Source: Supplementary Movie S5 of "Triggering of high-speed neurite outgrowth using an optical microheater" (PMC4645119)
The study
The authors focus a 1,455-nm infrared laser, which water absorbs strongly, through a microscope to warm a small area around cultured rat hippocampal neurons (from 18–19-day embryos). They test whether and how local warming affects neurites, and whether calcium and the cytoskeleton are involved.

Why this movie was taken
It looks at several neighbouring neurons in one field, rather than a single cell. Single panel, bright-field, no fluorescent marker and no drug described; uneven background was subtracted. Neurons were generally cultured 12–24 h before observation; the exact age here is not stated. Base temperature 36 °C, laser power 11 mW (about 5 °C of warming at this power in the paper's other experiments). A yellow circle marks the heat source. The printed clock runs from -60 s to 174 s, about 1 s per frame; 0 s is probably laser on. Heating lasted 60 s in most of the paper's experiments, but the duration is not stated for this movie. Scale bar 20 µm.

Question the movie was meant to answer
How do the neurites of neighbouring neurons behave, relative to the heat source and to each other, before, during and after local heating?

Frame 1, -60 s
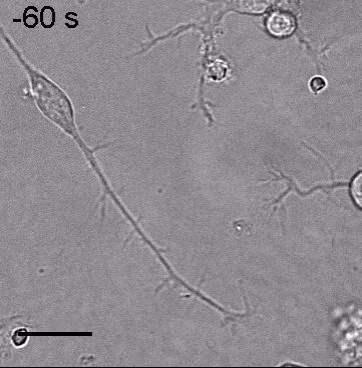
These are young hippocampal neurons building their first processes, and each neurite tip is a small motile machine. In neurons generally, bundled microtubules stiffen the shaft and carry material outward, while actin in the growth cone polymerises at the front and is pulled rearward by myosin. Advance, stalling or retraction depends on that balance, on adhesion to the substrate and on calcium. A few degrees of local warming could shift polymerisation, motor speed, channel activity or membrane tension within seconds, and the temperature gradient might give growth a direction. Having several neurons in one field tests whether neighbours respond together, and whether distance from the heat source matters.

At -60 s no heat source is marked, so this is the unheated state at 36 °C. A spindle-shaped bipolar neuron has extended a smooth neurite about 65 µm long, with fine filopodia along its shaft and a slender growth cone bearing a few long filopodia at its end. Across roughly 30 µm of open substrate, a neighbour sends out a shorter, forked neurite tipped with filopodia, and cells at the upper edge bear further branched processes. The intact, attached processes suggest healthy neurons; the small, dark, rounded bodies are probably dead cells or debris. One frame cannot show whether any tip is growing.

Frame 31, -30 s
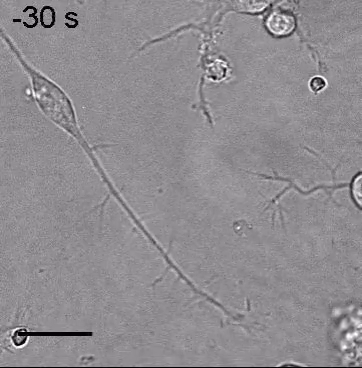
Without heating, the neurons keep their neurite shafts nearly in place while their actin-based tips explore, so this interval sets the baseline for spontaneous motility. The bipolar neuron's shaft holds its course, but its slender growth cone opens within about 10-20 s into a fan of fine filopodia reaching a few micrometres beyond the shaft. Along the shaft, filopodia stay rooted while their free ends swing, and one pair spreads into a V. This probably reflects actin assembly outpacing rearward flow locally, with little microtubule advance behind it.

The tips are not moving in step. The forked neighbour straightens its upper branch and sends a thin filopodium about 5 µm further into the open substrate, mostly in the last 10 s, whereas a neurite of the upper neuron loses a side filopodium and tapers to a simpler tip. Each tip therefore seems to act independently, with no shared direction. A real heat response must exceed this rapid filopodial turnover, ideally as sustained, directed movement of the shaft ends.

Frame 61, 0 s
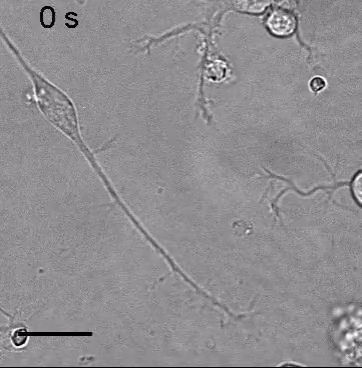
The neurons are still unheated, with no heat marker at 0 s, and their tips keep remodelling without consistent net advance. The bipolar neuron's shaft end stays put while its growth cone loses most of the fan it had opened, keeping a few filopodia. The paired filopodia along its shaft also dwindle. Filopodial actin is probably being disassembled or drawn rearward faster than it is replaced.

The forked neighbour remodels most. On its lower branch, spread filopodia give way to one thick, straight projection by about -10 s, which then thins within 5 s, leaving a bent tip. The filopodia may have zipped together, though lifting out of focus could also darken them. Its upper branch's long filopodium re-extends around -10 s, then draws back about 4 µm, so the earlier gain was not lasting growth. Meanwhile the upper neuron's tapered leftward neurite splays into a branched tip. Short-lived extensions in scattered directions alone would therefore be weak evidence of a heat response.

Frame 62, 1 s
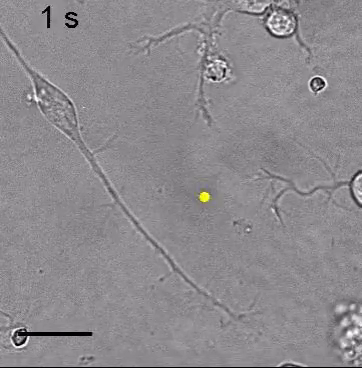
The neurons have just entered a temperature gradient, but their cytoskeleton has not visibly responded. The heat source now sits on bare substrate, touching no cell. The forked neighbour's upper branch tip lies closest, about 15 µm away, with the bipolar neuron's mid-shaft and the upper neuron's descending tip each about 20 µm away. The bipolar neuron's growth cone is farther, at roughly 35 µm. These neurites should therefore feel less than the peak warming, and the bipolar neuron is warmed more along its shaft than at its tip.

Heat diffuses through water over 20 µm in milliseconds, so the gradient is probably already nearly steady. Any later delay would then reflect the cells' own signalling and cytoskeletal assembly. Over this second the shafts hold their positions. The slight sharpening of the forked neighbour's lower tip and the upper neuron's descending tip falls within the earlier filopodial flicker, and gives no sign yet of attraction or collapse.

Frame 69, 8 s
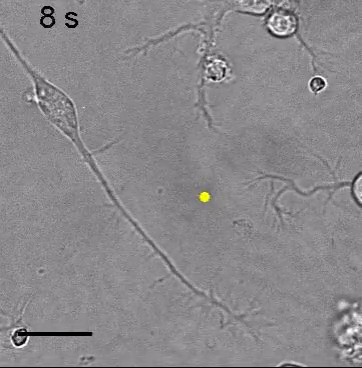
Several neurons have begun sprouting filopodia at nearly the same time, the first hint of a shared response; before heating, their tips remodelled independently. By about 4 s the bipolar neuron raises short filopodia along its distal shaft, and by 7-8 s its growth cone opens into a fan whose longest filopodium runs about 6 µm past the shaft end, away from the heat source. The forked neighbour's lower branch splays, while its upper branch reaches about 3 µm toward the heat. The upper neuron's leftward neurite sends its tip about 4-5 µm further outward. A neurite nearly 50 µm away also fans out, but it carried a similar fan at -60 s, so it is weaker evidence.

Each tip mostly extends along its own axis, so warming may be releasing protrusion rather than steering it. Faster actin assembly, perhaps aided by a calcium rise, could act within seconds, but neither is visible here. Shaft ends have hardly advanced, so microtubule-supported growth is not yet evident. A slight focus shift may also reveal filopodia already lying on the substrate, so persistence will be the test.

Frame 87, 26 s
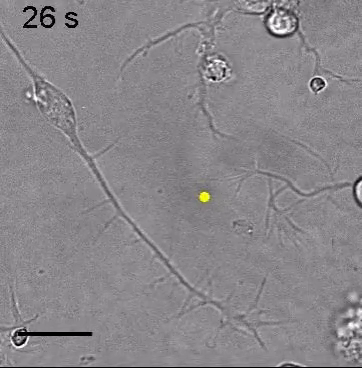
The near-simultaneous sprouting has lasted and strengthened, so heating now seems to have tipped several neurons toward protrusion, beyond their unheated flicker. The forked neighbour's lower branch fans out by 11 s and stays spread, while its upper branch gains about 5 µm toward the heat and splays. The bipolar neuron's growth cone builds filopodia 10 µm or more long, including one rising steeply by about 20 s and still present at 26 s. Persistence argues against focus drift alone.

Direction still looks unsteered: the bipolar neuron's new mid-shaft filopodia point away from the heat, and a neurite roughly 50 µm off lengthens outward. The upper neuron's leftward neurite lengthens and its descending one bends sideways, with smoother, thicker ends suggesting that shaft may be following. Probably warming speeds actin assembly, with microtubules entering the newly opened tips. Distant responses suggest broad warming or signalling within cells, though spontaneous growth there remains possible.

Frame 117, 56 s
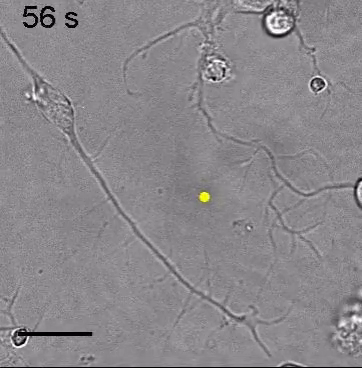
The heated neurons are turning exploratory fans into neurite shaft, growth that the brief pre-heating filopodia never achieved. In the forked neighbour's lower branch, the fan resolves between about 36 and 51 s into a thick stem roughly 8 µm longer, ending in two prongs. The bipolar neuron's dark shaft likewise pushes about 6-7 µm into its opened growth cone. Microtubules have probably invaded and bundled there, though bright-field cannot show them. The upper neuron's leftward neurite instead swings its end some 6 µm inward within about 2 s (26-28 s), too abruptly for growth; it probably lost adhesion under tension.

Neighbours also meet. The upper neuron's descending neurite advances several micrometres and appears to join the forked neighbour's upper branch by about 40-45 s. That branch swings some 7 µm toward it, about half of this before visible contact, so a pull through the contact cannot explain all of it. The bipolar neuron's steep filopodium stretches to about 15-17 µm and faintly meets a filopodium from the lower branch near 46 s, then parts by 54 s. The upper branch moves away from the heat, so its earlier heatward gain was not steering; neighbours kept at 36 °C would be needed to exclude spontaneous outgrowth.

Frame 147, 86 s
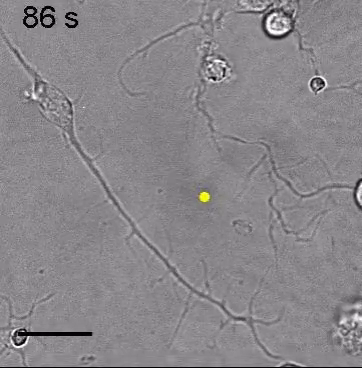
With heating continuing past 60 s, the neurons near the source are now adding connections more than length: their total visible process has stopped rising since about 55 s. A thread between the bipolar neuron's growth cone and a filopodium descending from the forked neighbour's lower branch is faint at 60 s and clear at 66-71 s. It opens near 78 s and is redrawn by 82-86 s, in projection, so the link is intermittent. The bipolar neuron's leading process lengthens by about 3 µm and reaches a cell at the lower edge, while the growth cone narrows into a compact branch point. Probably actin-rich fans are condensing around invading microtubules, with adhesion stabilising filopodia that find a partner.

Growth is uneven. A neuron at the field's edge, about 60 µm from the source, now raises a process roughly 11 µm long, pointing broadly heatward, and another pointing away. The forked neighbour's lower stem stalls and becomes beaded as its prongs curl back. The upper neuron's leftward neurite gains about 2 µm at its hook, and its descending neurite keeps its apparent contact while sending a thin tip toward the heat. Mid-shaft filopodia persist on both sides, again favouring general stimulation over steering.

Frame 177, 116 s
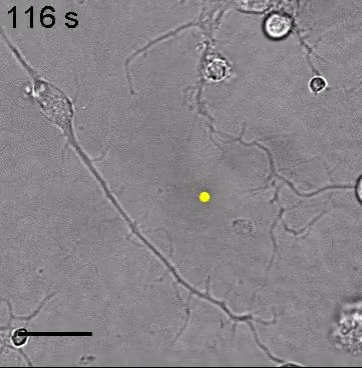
Gains and losses now roughly balance while the heat source is still marked: total visible process near the bipolar tip and forked neighbour stays level, so continued warming does not mean continued net growth. The upper neuron's leftward neurite loses its inward hook by about 101 s, giving up some 3-4 µm and straightening. A process beside the small rounded body near the upper neuron also fades or pulls back. The thread linking the bipolar neuron to the forked neighbour, by contrast, shows only a small gap at about 95-101 s. It is continuous again by 104 s and remains so at 116 s, so this contact is outlasting individual filopodia.

The forked neighbour redistributes its growth. Its descending filopodium thickens into a short branch, while its lower stem thins and one prong disappears. Its upper branch reaches past the upper neuron's neurite at 96-101 s, then a side branch sprouts by 116 s, with the two cells still apparently linked. Its stout heatward projection, prominent until about 96 s, shrinks to short stubs and one faint strand, further weakening the case for steering. Probably assembly and actomyosin pull are near balance, with loss wherever adhesion or microtubule support is weak.

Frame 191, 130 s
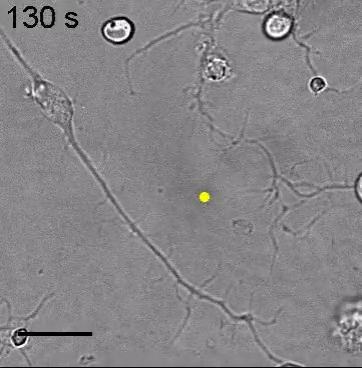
The neurons are holding their overall extent with heating still on, exchanging some processes for others. The bipolar neuron's branch point has not moved since before 100 s and its leading process holds, although the proximal side filopodium fades and the mid-shaft one toward the heat is nearly gone by 128 s. The thread from its branch point to the forked neighbour's descending branch still shows, thinner, at 126-130 s. The upper neuron's leftward neurite keeps its length but thins distally. Probably actin turns over while adhesion and microtubules stabilise what persists.

Thickened shaft is not always safe. The forked neighbour's lower stem, built by 56 s, thins until a gap shows by about 123 s, leaving dark swellings with thin strands between them and the shaft; part may have lifted out of focus. From about 120-125 s a thin strand runs alongside its main shaft, perhaps a filopodium touching its own cell. Its upper side branch gains about 3 µm, away from the heat. The far process beside the small rounded body regrows nearly 10 µm, so its earlier fading was temporary. Neighbours have lost their early synchrony. The round cell newly drifting in is floating, not responding.

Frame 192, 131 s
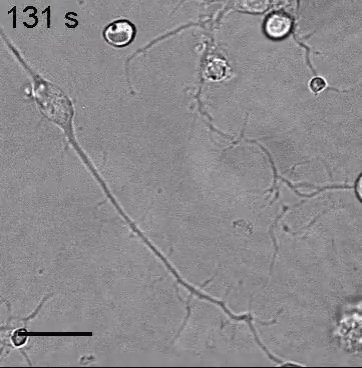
The neurons have just lost their heat source: the marker that was still present at 130 s is gone at 131 s, so heating lasted about 130 s here. In a comparable infrared microheating set-up, temperature rose within 100 ms and returned once heating stopped (PMC9371657). The cells are therefore probably already near 36 °C, but their architecture has not visibly responded. The bipolar neuron keeps its shaft, branch point and leading process, and the upper neuron's descending neurite stays apparently joined to the forked neighbour's upper branch. Polymer assembled during heating therefore does not collapse at once on cooling.

A few fine filopodia look sharper, including a short one on the bipolar neuron's mid-shaft, while others fade, such as the forked neighbour's thin heatward one. A slight focus change as the water cools could explain both. The test now is whether protrusion slows or shafts retract. Individual filopodia were already being lost during heating, but the bipolar branch point was still and total visible process steady, so prompt movement of shaft ends would point to cooling.

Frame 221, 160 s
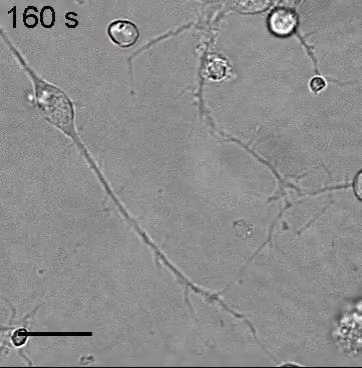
The neurons are now withdrawing and pulling their neurites taut, a shared reversal unlike the balanced turnover seen before switch-off. The bipolar neuron's branch point, still for the last 30 s of heating, starts moving within about 5 s and retreats about 10 µm by 160 s. About 4 µm of this comes in the first 10 s, straightening the shaft's kinks and leaving its leading process a thin thread still faintly reaching the lower cell. The side branch just behind the branch point shortens too, and the distant neuron at the field's edge draws in its process by a few micrometres.

The forked neighbour's curved branches and doubled strands condense into straighter lines, and its link with the upper neuron draws taut without visibly breaking. The thread from its descending branch to the bipolar neuron is lost from view at about 134-150 s. It shows again from 154 s, pointing to the displaced branch point, so the contact persisted or re-formed.

Cooling probably slows assembly so that actomyosin contraction wins. Calcium may contribute: in other cell types, cooling after a heat pulse can trigger calcium bursts (PMC9371657). The timing favours a cooling effect, but the upper neuron's leftward neurite barely shortens, so the response varies between neurites.

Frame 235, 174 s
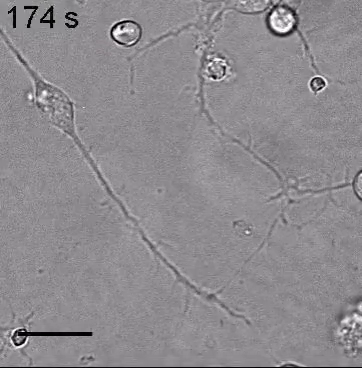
The withdrawal is slowing into a steadier state, with tips still trimming. The bipolar neuron's branch point, which had retreated about 10 µm, moves less than 1 µm more. Its leading process loses most of the distal thread within about 5 s, so roughly 10 µm of reach and the visible link to the lower cell are gone; the remaining tip shortens by about 2 µm. The neurite is now only about 3 µm longer than before heating, so most of its heated extension was reversible. The distant neuron at the field's edge is also still drawing in its heatward process.

Some contacts outlast free ends: the forked neighbour's descending thread still reaches the branch point, and its junction with the upper neuron survives, partly reshaped into a small loop. A strand below it slackens into a curve, so tension is not rising everywhere. Short filopodia reappear along the bipolar shaft and near its soma, suggesting actin assembly continues at 36 °C, although focus may sharpen some. The upper neuron's leftward tip stays put. Contraction probably faded as calcium and tension settled, but neither was measured here.

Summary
Young neurons extend neurites when actin-driven protrusion and microtubule support outweigh rearward actomyosin pull. At 36 °C (-60 to 0 s), shaft ends barely moved and filopodia turned over independently. Warming began at about 1 s. Filopodia sprouted on several neurons within about 8 s, and by 56 s some fans had become thicker shaft, probably as microtubules entered. The upper neuron's descending neurite apparently joined the forked neighbour's upper branch by about 40-45 s. A thread linked the bipolar neuron to the forked neighbour intermittently from about 46 s, and the bipolar leading process reached a lower cell by 86 s. From about 55 s to 130 s, total visible process near the source stayed level: losses matched gains, and one thickened stem thinned and opened a gap by 123 s. After the heat marker vanished at 131 s, neurites withdrew and straightened: the bipolar branch point, still until then, retreated about 10 µm by 160 s and then held. By 174 s the bipolar neurite was near its original length, but the contacts with the forked neighbour survived. Faster assembly under warmth, then dominant contraction on cooling, is a plausible explanation, but no molecule was measured here.

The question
The movie answers this partly. Before heating (-60 to 0 s), neighbours remodelled without net advance or coordination. During heating, several extended together (8-56 s), but along their own axes or onto a partner rather than consistently toward the source. The bipolar neuron's leading process grew away from it, the forked neighbour's heatward projections did not last, and an edge neuron extended processes both heatward and away. Neighbours formed contacts (about 40-86 s), then extent levelled off and synchrony was lost (116-130 s). After heating, many neurites withdrew or straightened (160, 174 s), whereas the upper neuron's leftward neurite barely shortened. In two of the authors' other movies with about 2 min of heating (S2, S3), visible process also increased during heating, but it clearly fell afterwards in only one. With one field, one heating cycle and no unheated control here, causation and absence of steering remain suggestive; contacts are projections only.

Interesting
1. Some contacts outlast free tips. The upper neuron's junction and the thread to the bipolar branch point are present at 174 s, while the bipolar leading process loses its distal thread; yet that thread had also reached a cell, so contact alone does not protect. Adhesion strength may decide. Confidence: moderate for the difference, low for the cause. Test: image N-cadherin and actin, and block adhesion.

2. Distant cells seem to respond. A neurite about 50 µm from the source and a neuron at roughly 60 µm bear longer processes at 86 and 130 s than at 1 s, and the latter's shorten after switch-off. Small temperature rises may suffice, or growth was spontaneous. Confidence: low to moderate. Test: map temperature and compare unheated fields and graded distances.

3. Withdrawal is abrupt: after at least 30 s without movement, the bipolar branch point retreats about 4 µm within 10 s of switch-off. Stored tension may be released as assembly slows, or cooling may trigger a calcium burst, as in other heated cells (PMC9371657). Confidence: moderate for timing, low for mechanism. Test: repeat with varied heating durations, gradual cooling, blebbistatin and calcium imaging.

